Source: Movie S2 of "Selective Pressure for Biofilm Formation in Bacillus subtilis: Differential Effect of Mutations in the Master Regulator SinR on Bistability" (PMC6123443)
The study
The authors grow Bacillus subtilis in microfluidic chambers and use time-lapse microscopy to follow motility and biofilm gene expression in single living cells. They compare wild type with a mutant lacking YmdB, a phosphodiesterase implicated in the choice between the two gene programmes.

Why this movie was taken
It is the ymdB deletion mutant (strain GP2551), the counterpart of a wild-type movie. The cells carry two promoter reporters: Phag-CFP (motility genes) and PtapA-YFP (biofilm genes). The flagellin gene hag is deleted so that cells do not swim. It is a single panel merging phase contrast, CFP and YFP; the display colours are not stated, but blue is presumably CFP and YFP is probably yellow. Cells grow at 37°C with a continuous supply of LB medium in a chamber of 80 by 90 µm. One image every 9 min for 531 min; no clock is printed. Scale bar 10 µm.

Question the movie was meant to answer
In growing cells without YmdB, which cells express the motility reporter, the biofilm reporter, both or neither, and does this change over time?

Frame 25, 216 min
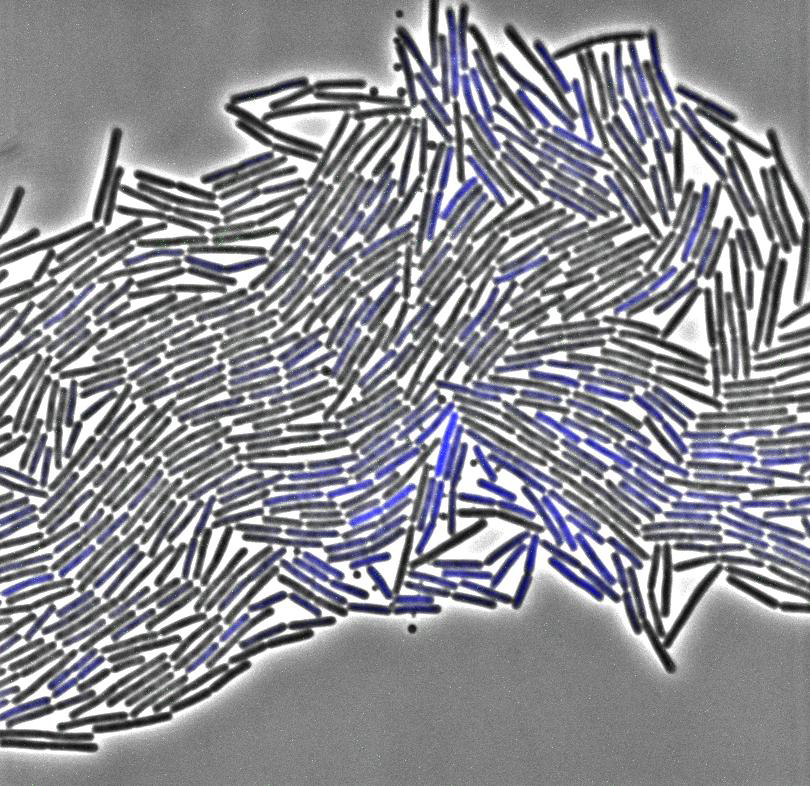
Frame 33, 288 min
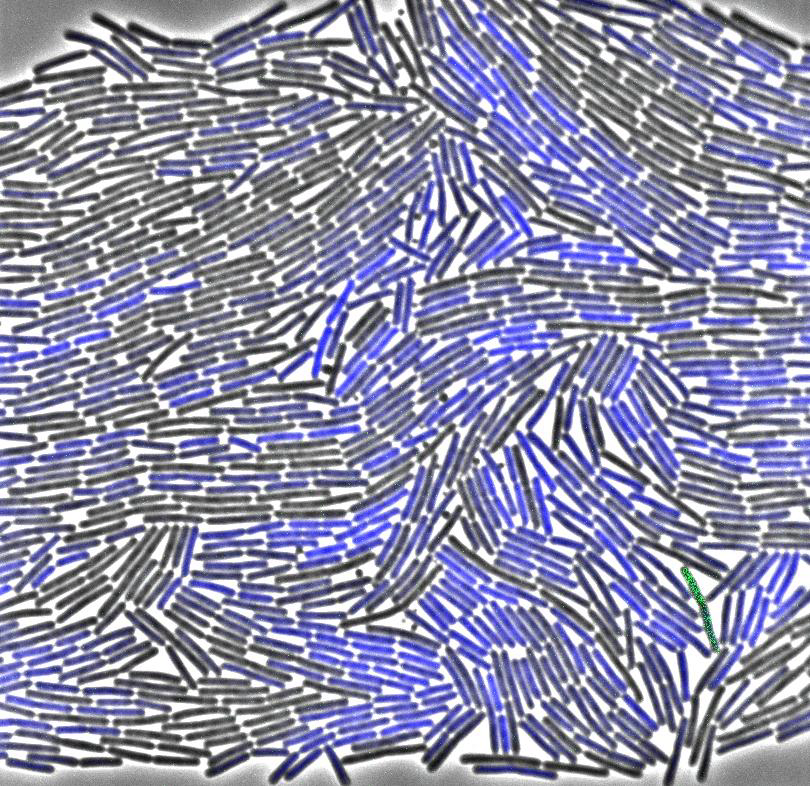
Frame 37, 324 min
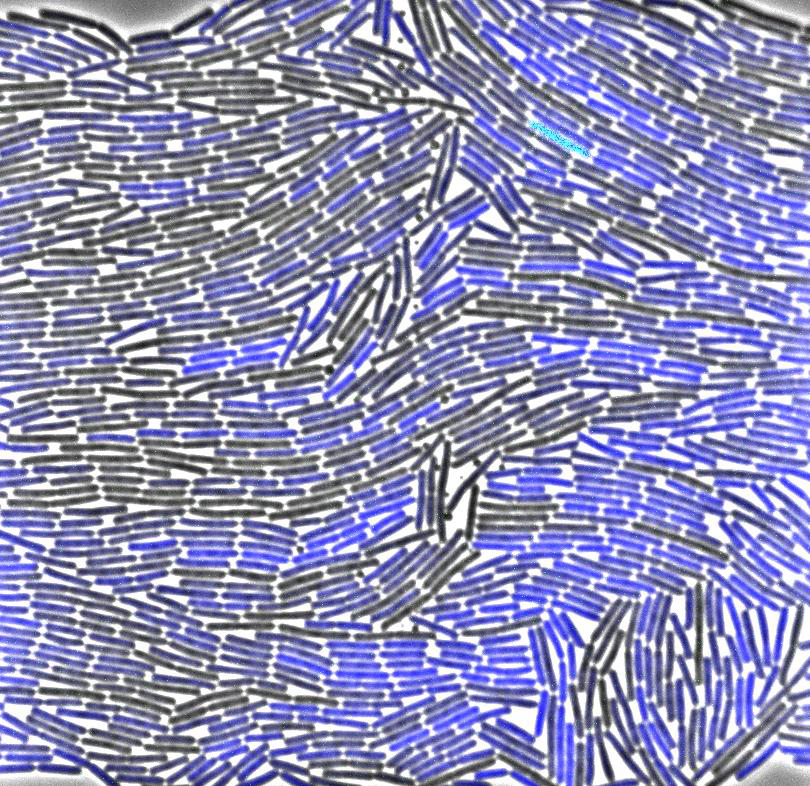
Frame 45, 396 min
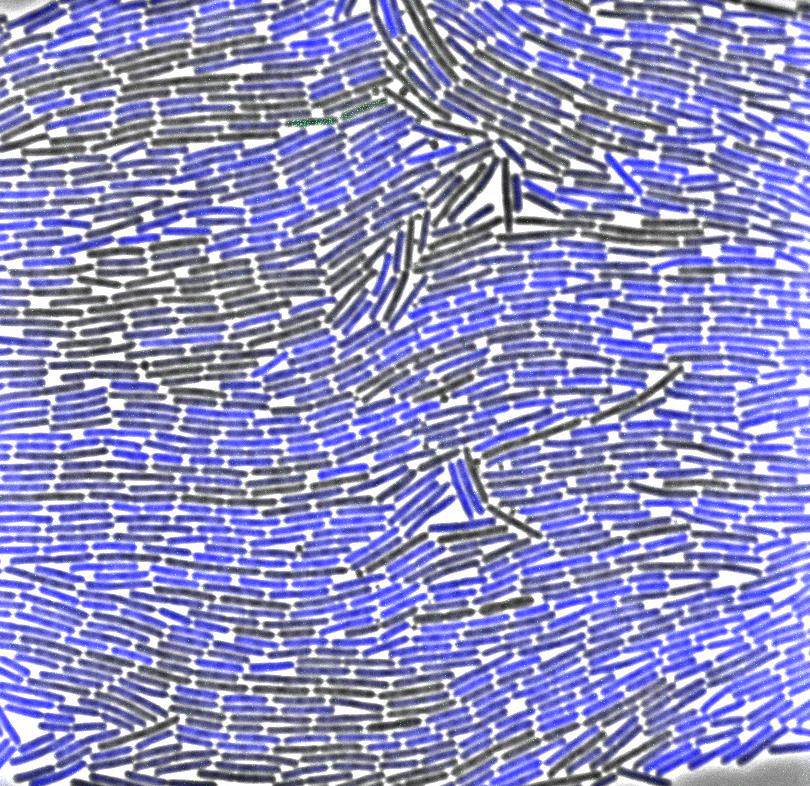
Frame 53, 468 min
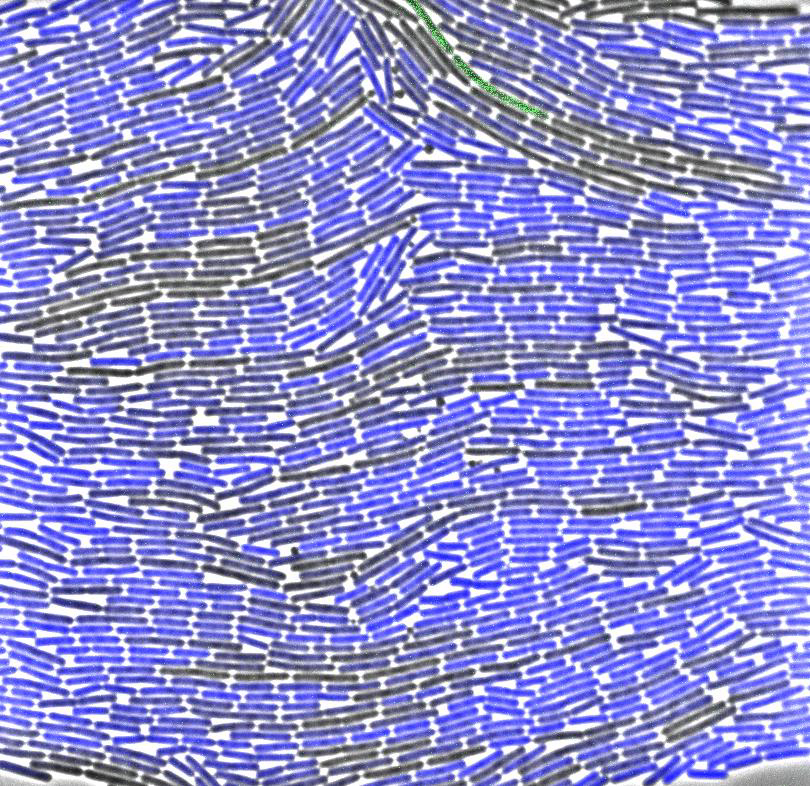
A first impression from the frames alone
One family carries strong motility and strong matrix reporter together through a division. Seen: a cell among CFP-positive relatives gains PtapA-YFP at 315 min, brightens strongly by 333 min and divides into two similarly bright daughters by 351 min. Signal in both reporter channels stays strong until they leave view. Established: the SinR-SlrR switch is expected to make the two programmes largely exclusive. Inference: a stable CFP should fall visibly over 45 min of growth if hag had shut off, so continued hag transcription is possible. YmdB may therefore be needed to couple the two arms, not only to open the matrix arm. Bleed-through from a very bright YFP signal is an alternative.

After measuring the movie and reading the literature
Bacterium runs motility and biofilm genes together
In a mutant lacking YmdB, one bacterial family (1 of 5 biofilm-reporter families seen) keeps its motility reporter bright while its biofilm reporter switches on and passes both to two daughters, but the authors already tracked and published this same cell.

What could not be tested comes first. Single-reporter strains, short-lived reporters and raw separate images are not available, so continued hag transcription is inferred, and no cause was tested.

Bacillus subtilis cells usually run either motility or matrix genes. In this ymdB mutant movie one blue, motile-type cell turns on the tapA reporter at 315 min, and by 351 min two bright daughters carry both colours. It is one family, 1 of about 5 YFP lineages in the movie; two others are weakly blue and two have no blue.

Could YFP leak into CFP? The two lineages without blue, one as green as a mean excess of 86, have a blue excess near zero, and Fig. 3D shows YFP with almost no CFP. One measurement leans the other way: in the lower-right filament blue rises from 19 to 55 as YFP appears, and CFP rises with YFP in Fig. 3B. That is too little to explain this family's blue, about 160-170.

Is hag still on? The family doubles in 34 min, so an unreplaced CFP would fall to 0.48 in 36 min and 0.40 in 45 min. In pixels least affected by clipping, blue does not fall (159, 166, 174, 172, 168), although these values are near the display ceiling. The authors' trace, read by eye, keeps 0.86. Against this, CFP drops from 100 to 82 in the last 18 min, and cells the authors call 'switching off' fade slowly. I put continued hag expression at about 80%.

A role for YmdB in coupling the two arms does not follow: the paper counts 0.3% such cells in wild type and 0.2% in the mutant, and wild-type movies show them. Loss of SinR gives both programmes, but whether this family is a suppressor cannot be told before it leaves view.

Most importantly, this is already published. Fig. 3E plots the event as 'both genetic programs are expressed simultaneously', and the matching Movie S4 clip tracks this very cell. A commentary repeats that a few wild-type cells express both; a later biofilm study, partly read, measures hag-tapA among many reporter pairs. Only the dilution comparison is added here. Low interest.

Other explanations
1. YFP bleeding into CFP: about 2% as an explanation of this family. Against: B-R is about 0 in 2 of 5 lineages at G-R up to 86, Fig. 3D shows YFP near 53-62% with CFP near 0-2%, and relatives are blue before any green. For: in the lower-right filament B-R rises 19 to 55 as YFP appears, and in Fig. 3B CFP rises from about 32 to 44 with YFP. That rise is too small to make this family's blue, and may be real CFP.
2. CFP left over after hag shut-off: about 17%. For: the late dip in Fig. 3E, and cells called 'switching off' in Fig. 3C lose CFP slowly, about 70 to 32 in 130 min. Against: flat for the first 27 min, and end level twice the dilution prediction.
3. sinR suppressor mutation as cause (compatible with the best explanation): about 10-15%, untested. For: ymdB sinR cells and some suppressors express both (Fig. 5C single cells look cyan). Against: the paper calls the state transient and wild type shows it too. The family leaves view after about 45 min.
4. YmdB couples the two arms (first reader): about 3%. Against: 0.3% double cells in wild type and 0.2% in the mutant.

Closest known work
PMC6123443 (source; opened): same cell, same movie, same claim. Left as new: only the comparison of CFP with dilution by growth and the note that both daughters are double, visible in the authors' own clip. 
PMC6282208 (commentary; opened): a few wild-type cells express both, and sinR-deletion suppressors express both; no tracking. 
PMC10469600 (biofilm multi-tasking; opened in part): dual-reporter strains including hag-tapA, by flow cytometry of colonies; says earlier work found motile and matrix cells distinct, and that many reporter pairs overlap; I did not find the hag-tapA value; no lineages, no ymdB mutant. 
PMC10134886, PMC11187747 (search abstracts only): models and data on SinI-SinR-SlrR control of matrix expression.

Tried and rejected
Bleed-through was tested on all 5 YFP lineages: 2 show no blue, 2 are weakly blue, and one of those rises in blue as YFP rises, which is reported against my reading. Whole-mask B-R (136 to 102) was not used as CFP loss because 42-62% of pixels are clipped; dark-phase pixels show no fall (159 to 168) but sit near the ceiling. Fate of the sister cell before YFP onset could not be settled by eye. Absolute wild-type against mutant double-positive pixel fractions (0.7-20% of YFP pixels in sampled S1 frames from frame 25) were not compared because thresholds and display gains are not matched. A YmdB-specific uncoupling was rejected.

